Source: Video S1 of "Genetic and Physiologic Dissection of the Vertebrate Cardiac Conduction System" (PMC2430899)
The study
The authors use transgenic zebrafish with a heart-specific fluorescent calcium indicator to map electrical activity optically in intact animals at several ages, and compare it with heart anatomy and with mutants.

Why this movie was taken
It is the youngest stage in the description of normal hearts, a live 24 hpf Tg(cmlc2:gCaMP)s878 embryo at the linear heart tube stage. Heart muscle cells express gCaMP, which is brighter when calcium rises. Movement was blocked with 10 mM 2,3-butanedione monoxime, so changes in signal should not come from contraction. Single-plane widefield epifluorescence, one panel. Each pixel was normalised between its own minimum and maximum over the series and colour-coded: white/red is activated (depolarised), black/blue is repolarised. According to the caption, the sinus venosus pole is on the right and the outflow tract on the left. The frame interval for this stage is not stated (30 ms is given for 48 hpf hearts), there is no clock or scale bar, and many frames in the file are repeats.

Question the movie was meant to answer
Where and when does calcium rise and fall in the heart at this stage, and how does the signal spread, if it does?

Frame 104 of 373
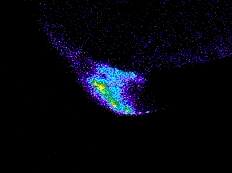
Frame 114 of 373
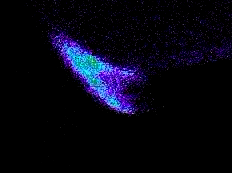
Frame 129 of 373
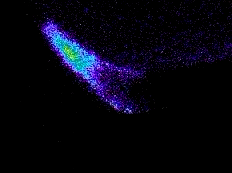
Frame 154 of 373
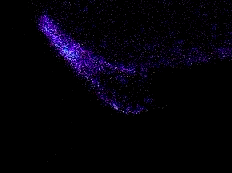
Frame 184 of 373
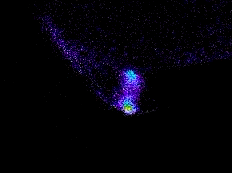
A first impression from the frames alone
Conduction slows in mid-tube and then speeds up, with no visible atrioventricular halt. Seen: in every followed beat the front advances slowly through the middle (about frames 96-106, 191-201, 286-297), then the outflow half fills within a few distinct images (106-117, 204-212, 297-307). From the notes, the later pace is two to three times faster. Established: at 48 hpf the front holds at the atrioventricular canal, while a linear tube is expected to conduct without such a delay. Inference: a zone of weaker coupling or excitability may exist before the canal is visible, with faster tissue beyond it. Alternatives are a tube bending in depth, or residual shortening that pulls tissue against the front and later relaxes.

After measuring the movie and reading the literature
Young heart tube conducts slowly, then faster
In all three complete beats of one day-old zebrafish heart the calcium wave moved slowly through the first half, sped up by about 1.5 to 2.4 times in the outflow half without pausing, and slowed again at the exit, much as the authors themselves drew and described.

Two tests that the claim needs could not be completed. Tilt of the tube in depth needs another view. Movement along the tube was zero ahead of and early in the wave, with an imposed shift recovered, but could not be measured once the outflow half lit up.

At one day the zebrafish heart is a single tube, and a calcium wave crosses it from the venous end to the outflow end. The first reader saw the wave slow in the middle, then hurry through the outflow half, with no stop where the atrioventricular canal will form.

The file holds 150 distinct images and three complete beats of one embryo. In 3 of 3 beats the wave covers about 6-7.5 px per image between 20 and 60 px along the axis and about 11-12 between 60 and 80. The step is 1.6-1.9-fold across six thresholds and up to 2.4-fold on the centreline; a beat cut off by the start of the file points the same way, at 1.4-1.6. Resampling within single beats is less kind: several intervals reach 1. The step therefore rests on its repetition, and beats of one heart share one geometry.

There is no halt in 3 of 3 beats. Recruitment of new tissue stays above a third of its peak in mid-sequence, while the same measure at 48 hpf drops to 10-13% at the canal.

The separate slow zone is not supported. The middle is at most slightly slower than the stretch before it, the slowest spot moves with the path, slab medians reverse under fixed thresholds, and every interval in the complete beats includes no difference. The reader also missed slowing at the outflow tip, seen in 3 of 3 beats on the straight axis.

The simplest account is a slow tube whose presumptive ventricle already conducts faster. That cause is inferred: no chamber marker or voltage signal is present.

The paper already says this. Its text reports slow linear conduction without significant pauses and acceleration in the outflow half; its Discussion attributes this to ventricular cells acquiring faster conduction; Figure 1B marks the fast region with an arrow and draws crowding before it and at the tip. Later 3D work finds even spread at 36 hpf, with fast chambers emerging around an AV canal whose speed does not change.

Verdict: the acceleration and absence of a halt are the authors' own result. A slow segment before the canal would need 3D imaging of several 24 hpf hearts with motion fully blocked.

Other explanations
1. Nascent AV slow zone in mid-tube (reader's hypothesis), about 7%. For: in Fig 1B isochrones 4-6 are somewhat closer than 1-4 by eye. Against: all resampling intervals in the complete beats include no dip, the slowest place moves with path, and slab medians reverse under fixed thresholds.
2. Tilt or bending in depth changing apparent speed, about 20-25% as main cause. Needs a second view or 3D stack, which does not exist here. Both walls give the step but share the same tilt.
3. Residual contraction, about 10% as main cause. Against: the resting wall pattern shows 0 px axial shift ahead of and early in the wave (phases 2-7) and late (26-28), and an imposed 3 px shift is recovered; outflow edges shift only 1-3 px sideways before and during activation, mid-tube edges up to about 5 px, mostly brightening. Unresolved: at phases 8-9 the two windows disagree (4 and 0 px), and at 20-22 they give 8 and 6.5 px with lower correlation; the bright signal itself dominates there, so real motion is neither shown nor excluded. The authors also hand-corrected small shifts.
4. Colour-scale, normalisation or repeated-frame artefact, under 5%. Against: repeats removed; several thresholds and two colour readings agree.
Tilt could add to a genuine difference.

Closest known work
PMC2430899 (source, opened): the nearest; same stage, acceleration in the outflow half and no AV delay. It does not call the middle a slow zone. What is left as new is only the numerical estimate from its own movie.
PMC5747520 (opened): cell-resolved 3D calcium mapping, 36-52 hpf. Even spread at 36 hpf; chambers later speed up while AV canal speed is unchanged; cites the early tube as slow and near-uniform. Later stages only.
PMC4161048 (opened): voltage and calcium at 36, 54 and 102 hpf; peristaltic wave without clear boundary at 36 hpf, AV delay by 54 hpf. Later stages.
PMC5715694 (review, opened): tubular hearts conduct slowly and homogeneously; AV junction and outflow tract stay slow while chambers become fast. Mainly chick and quail.

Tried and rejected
Discrete mid-tube slow zone: not robust to path, threshold or resampling. Colour-scale and repeated-frame artefact: rejected. Wall movement: rejected before and early in the wave, with an imposed-shift control; not resolved during the fast phase. Depth tilt: cannot be tested. Insensitivity to a halt: rejected by the 48 hpf control. In the truncated first beat the 20-40 px fit is meaningless (negative), so only its later segments were used. Searches on chick tubes, AV delay and Wnt11 gave no closer 24 hpf measurement.

